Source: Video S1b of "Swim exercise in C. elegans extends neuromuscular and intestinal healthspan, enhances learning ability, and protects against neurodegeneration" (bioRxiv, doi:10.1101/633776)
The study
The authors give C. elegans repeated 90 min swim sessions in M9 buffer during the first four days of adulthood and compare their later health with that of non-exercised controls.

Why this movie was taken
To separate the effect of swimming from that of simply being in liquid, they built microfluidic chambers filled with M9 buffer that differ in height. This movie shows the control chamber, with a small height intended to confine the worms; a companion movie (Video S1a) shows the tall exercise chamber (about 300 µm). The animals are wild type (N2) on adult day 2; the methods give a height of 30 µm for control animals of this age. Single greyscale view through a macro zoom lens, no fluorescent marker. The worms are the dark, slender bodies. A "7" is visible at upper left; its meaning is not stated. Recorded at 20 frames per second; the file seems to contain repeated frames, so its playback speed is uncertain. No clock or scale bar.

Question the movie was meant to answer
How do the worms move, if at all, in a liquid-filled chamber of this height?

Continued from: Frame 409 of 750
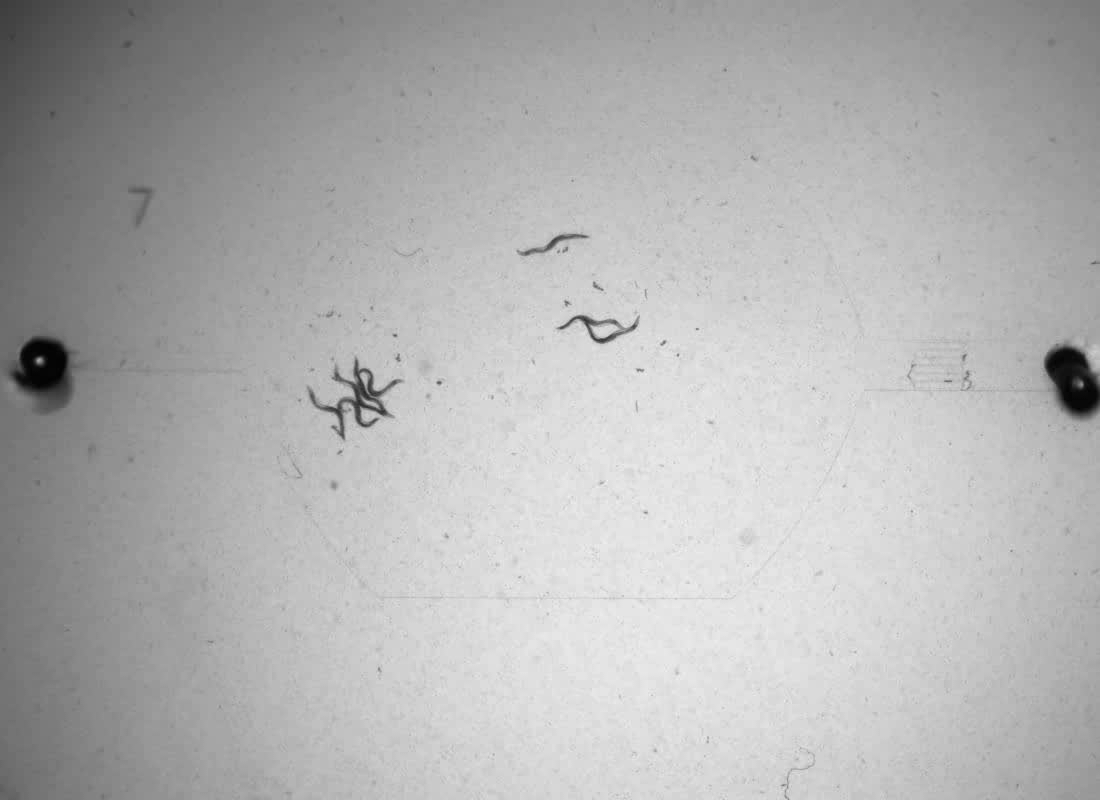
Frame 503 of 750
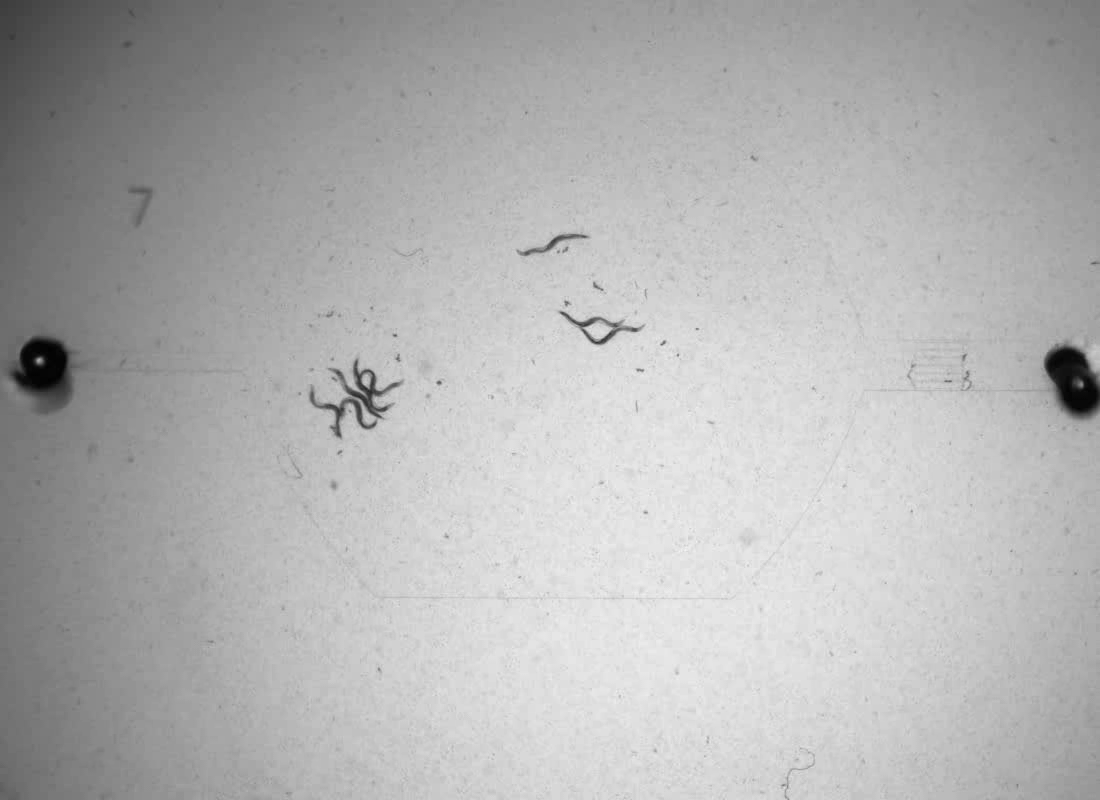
The outermost worm in the group completes another clear cycle, so its muscles alternate repeatedly instead of twitching. Its curled head end bends over, reaches out nearly level around frame 456, then draws in and curls up again by frame 503, and the bends behind it pass toward the tail. The cycle takes nominally 5 to 6 s, about five times the swimming cycle in the companion chamber. Wall drag probably slows it, and slipping waves yield little net thrust.

The hooked worm now swings its freed, paler end up, down and up again, while its pointed end holds a tight coil inside the cluster.

The pair passes through parallel bending again before another trough and eye-shaped space form, near frame 505. The two outer ends do not keep time with each other because they belong to different animals: the raised one is the upper worm's tail, and the other is the lower worm's head, which has cycled faster. The bodies stay side by side and do not exchange places. Neither travels appreciably, and the lone worm remains unchanged.

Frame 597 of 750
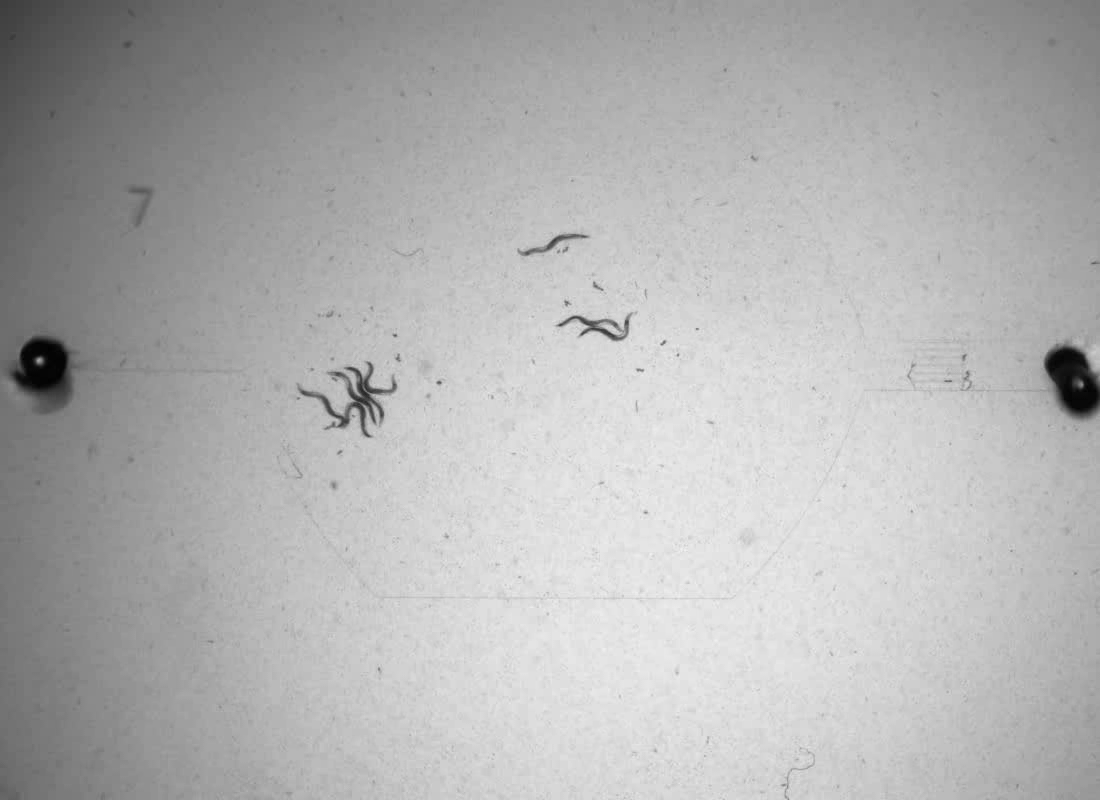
The crowded worms keep alternating bends, and neighbours now fall partly into line. In the group, the coil at the hooked worm's pointed end opens steadily into a shallow S, probably as its inner-side muscle relaxes and the opposite side shortens. By frame 597 several bodies there lie in nearly parallel curves. The outermost worm bends its upturned head over again and stretches it outward, slightly farther than in earlier cycles, before it starts to turn up.

In the pair, the lower worm's trough runs out at the tail, which swings down and hangs away, then lifts toward its neighbour as the following bend arrives. The head meanwhile hooks steeply up, and the bodies close into near-parallel arches. This renewed alignment, now also in the group, revives the idea that contact in a thin gap makes neighbours bend in step. It remains intermittent, however, and the pair's unequal rhythms could bring them into line by chance.

The pair does not travel and the outermost worm only creeps. Nothing thrashes, and the lone worm is unchanged.

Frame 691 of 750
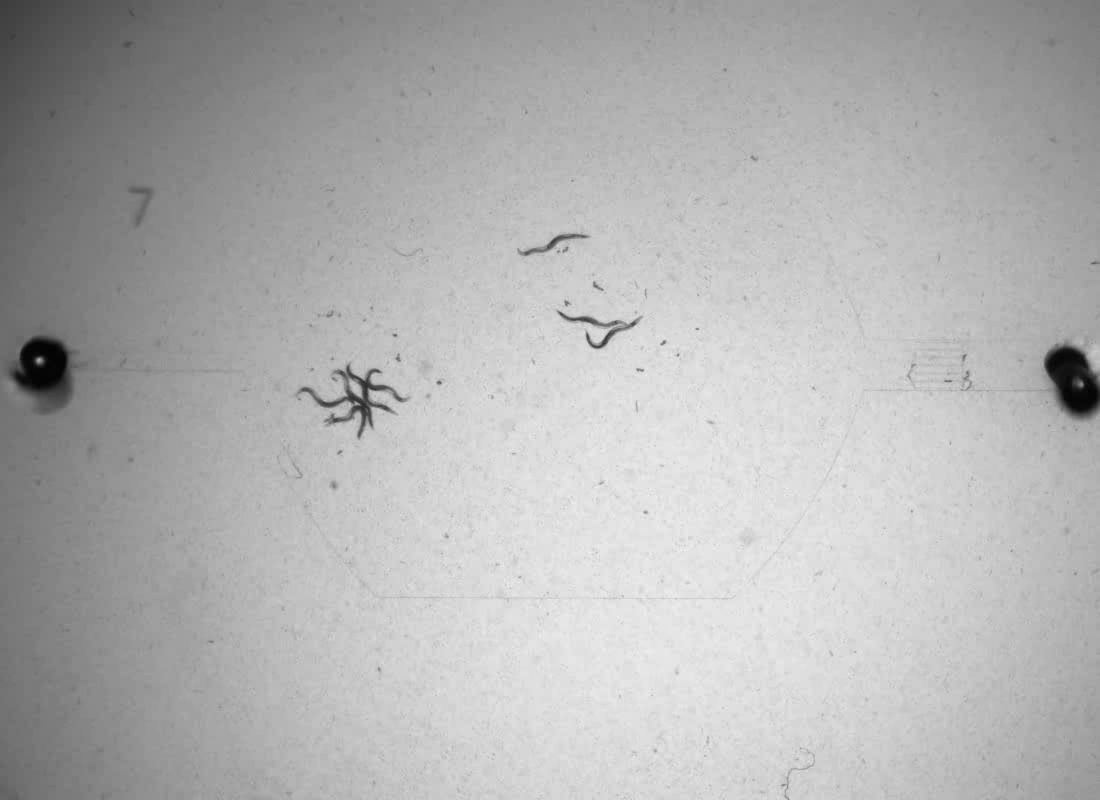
The worms' shared alignment breaks down again: each active animal bends on its own slow schedule, so contact-driven synchrony looks intermittent at best. In the pair, successive waves in the upper worm have come about 180 frames apart on average, against about 130 in the lower one, so the two must drift in and out of step. The lower worm's trough deepens into a U as it passes mid-body, and its tail peels away from the upper worm, leaving the two touching only near their heads. They are therefore not stuck along their lengths, and its muscles can pull the body clear of a neighbour despite the walls.

In the group, the parallel curves fan into a star. The worm facing the pair uncurls its raised end outward, while the outermost worm curls its head up and then swings it back out. When fully drawn in, that head lies about a sixth of a body length farther out than at frame 189, a slow net crawl. Ends sweep while the crossing point stays put, probably because entanglement adds to wall friction there.

Nobody thrashes. The lone worm still holds its posture, so it may be quiescent, tightly wedged or dead.

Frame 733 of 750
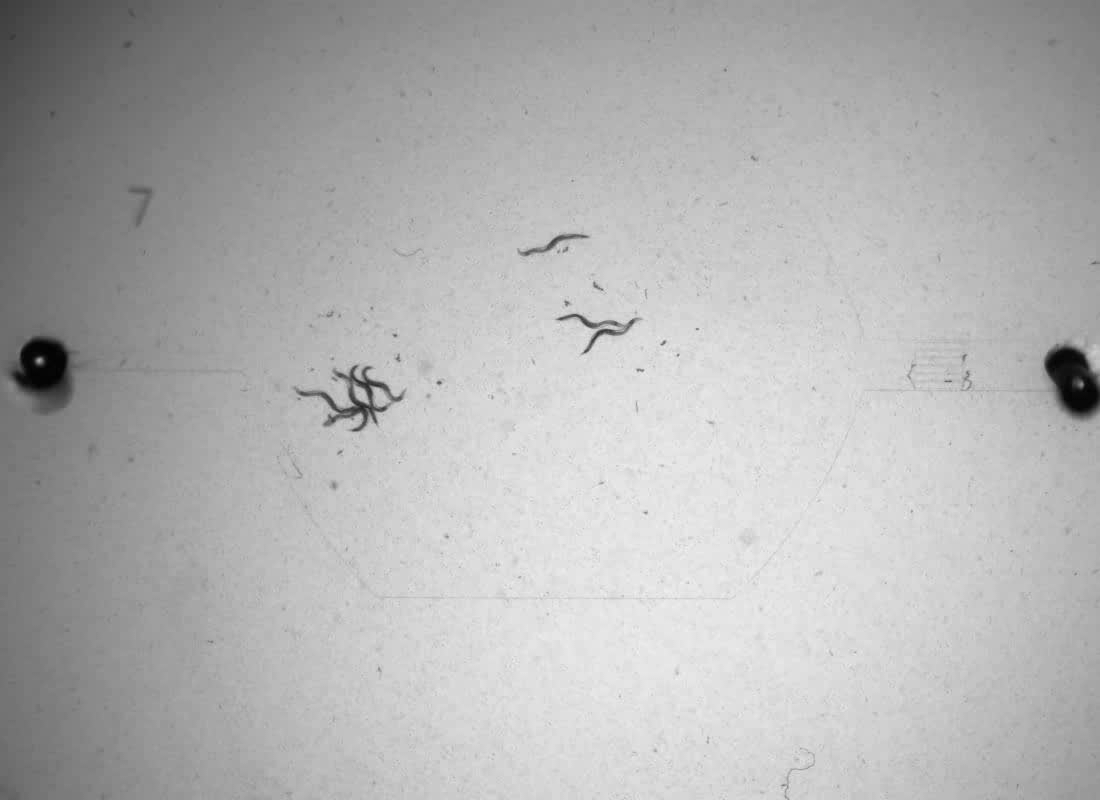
The lower worm of the pair completes another head-to-tail wave, this time with its tail clear of its neighbour. Its trough shifts steadily toward the tail and disappears at the tip while an arch grows behind it, turning the U into a shallow S with the tail pointing away. Contraction probably passes along one side while the opposite side takes over behind it. The direction, from the paler, probable head to the darker tail, is that of forward crawling.

The run from mid-body to tail takes about 40 frames, nominally 2 s. This is the slowest cycle so far: the trough reached mid-body about 180 frames, nominally 9 s, after the one before it. The pair still does not move, so the waves slip almost completely, probably because smooth walls and a neighbour's body give the sides little to push against.

In the group, the outermost worm levels its head end, a lower end hooks inward, and the star contracts with several ends curving roughly alike. The alignment again comes and goes. No animal thrashes, and the lone worm remains still.

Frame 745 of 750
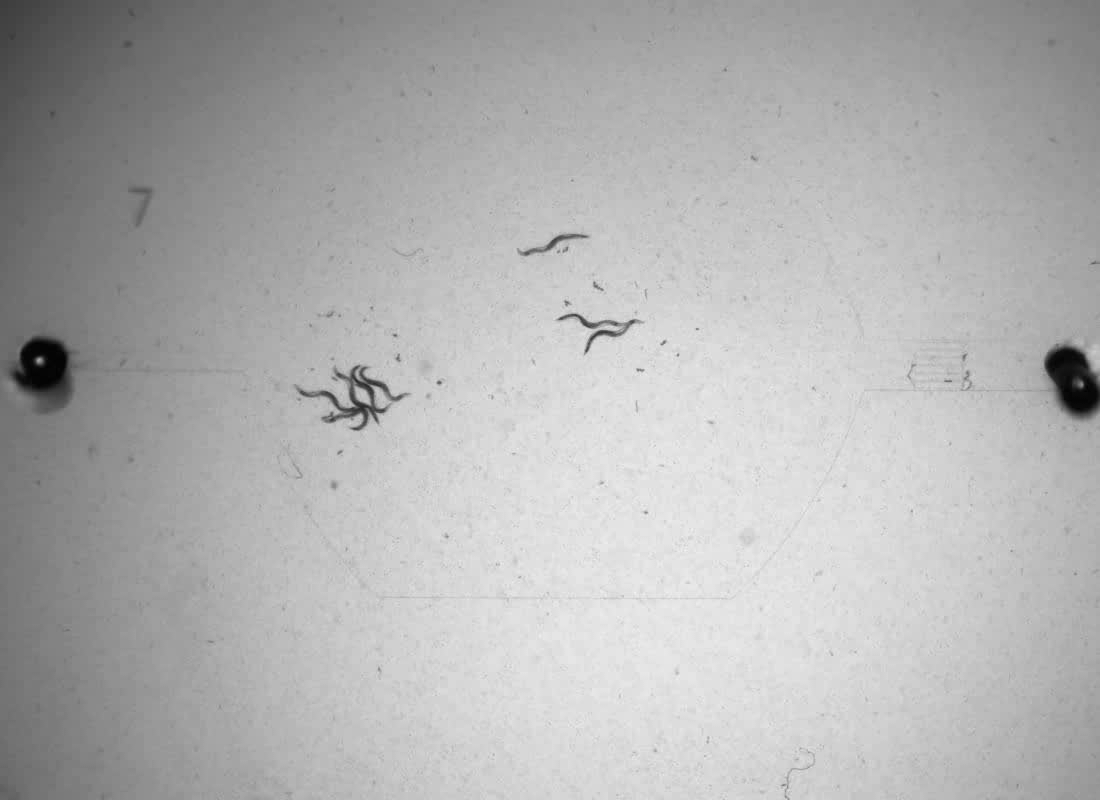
The worms make only a small part of a bend in a nominal 0.6 s, time for more than half a swimming cycle in the companion tall chamber. In the pair, the arch in the lower worm rounds further and moves toward its tail, which points more steeply away from its neighbour, while its head levels and tips outward. This continues the head-to-tail wave. In the group, the worm facing the pair extends its end a little, while the crossing point stays put. The lone worm is unchanged.

Across nearly the whole movie, the active worms send repeated slow waves along their bodies without thrashing. The pair gains no measurable ground, and the group's outermost worm creeps about a sixth of a body length. Their muscles still work, so the control is restricted crawling in liquid and not rest. Wall friction is the likeliest brake on the rhythm, and poor grip on smooth walls could explain the slipping, with entanglement adding to both. Without muscle or neural recordings, reduced motor drive cannot be excluded.

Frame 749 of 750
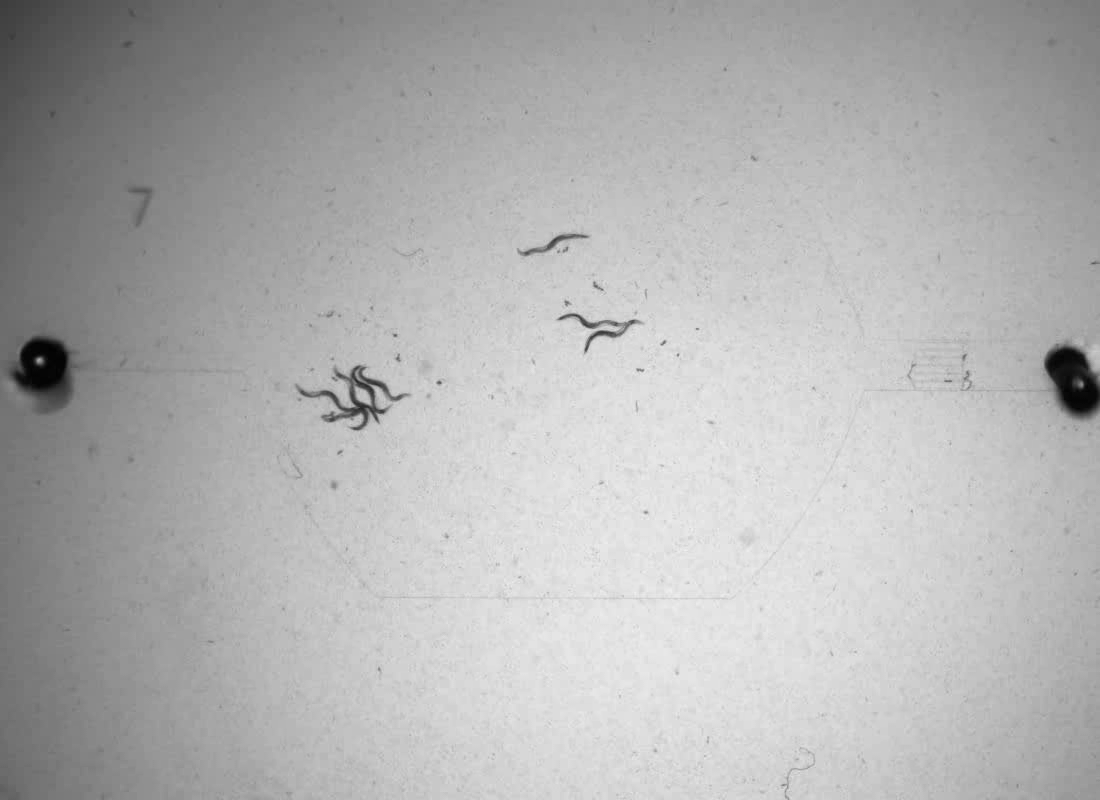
The worms barely change posture over these last four frames, nominally 0.2 s. The lower worm of the pair keeps its arch with the tail pointing away from its neighbour, its head tips down very slightly, the group keeps its crossing point and spread ends, and the lone worm is as before.

A worm swimming in the companion tall chamber covers about a fifth of a bending cycle in four frames. Here, bends with a period of several seconds should barely shift, and the small change seen is ordinary for any four frames of this movie, so the active worms have not stopped. So short an interval is weak evidence on its own. It adds nothing to the choice between wall friction and reduced motor drive as the cause of the slow bending.

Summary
Each worm bends by alternately contracting body-wall muscle on its two sides, and the resistance of its surroundings shapes the resulting gait. In this shallow M9 chamber the active worms crawled almost in place over a nominal 37 s. From the first frames, bends in the pair travelled from the paler, probable head to the darker tail. The lower worm passed six troughs through mid-body (frames 43, 189, 287, 409, 505 and 687; nominally 2, 9, 14, 20, 25 and 34 s), and the upper worm kept its own, slower rhythm. The group's hooked worm closed into a loop by frame 205 (10 s), straightened its paler end by frame 409 (20 s) and then swung it repeatedly. The group's outermost worm cycled about every 6 s and crept outward by about a sixth of a body length. The group stayed around its crossing point, and the lone worm never visibly moved. Wall friction probably slowed the bends, with entanglement adding to it.

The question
The movie largely answers it. Most worms move: they make slow, sinuous, crawl-like waves, but they neither thrash nor travel appreciably. Frames 1-85, 153-245 and 609-733 show travelling waves best; comparing frames 1, 349 and 749 shows how little the pair moved. Cycles average about 125 to 130 frames in the lower and outermost worms and about 180 in the upper one, against about 20 for swimming in the companion tall chamber, so the rhythm is roughly six to nine times slower. That ratio assumes both files play at the same rate; absolute times stay uncertain. The contrast with the tall chamber supports height as the cause, but these two movies alone cannot exclude reduced motor drive or show whether the behaviour lasts 90 min.

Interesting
The pair's waves slipped almost completely: about six cycles gave no measurable advance, whereas a worm on agar gains about one wavelength per cycle because its groove stops sideways slip (PMC2430527). Smooth walls may resist sliding almost equally in every direction, so muscle work yields no thrust and these controls may not be at rest. I am sure of the slip, less so of its cause. Tracking single worms across chamber heights and wall textures, with muscle calcium imaging, could separate poor grip, entanglement and weak motor drive.

Neighbours sometimes bent in parallel (frames 349 and 597), then fell out of step. The pair's unequal periods alone would produce this, so contact-driven coordination is doubtful. Tracking body curvature in touching and separated worms, with shuffled pairs as controls, would test it.

The lone worm held one posture throughout while others bent. It could be quiescent, tightly wedged or dead; I am sure of the stillness, not its cause. Higher magnification could reveal pharyngeal pumping and body width, and a touch or release into deeper liquid could test responsiveness.

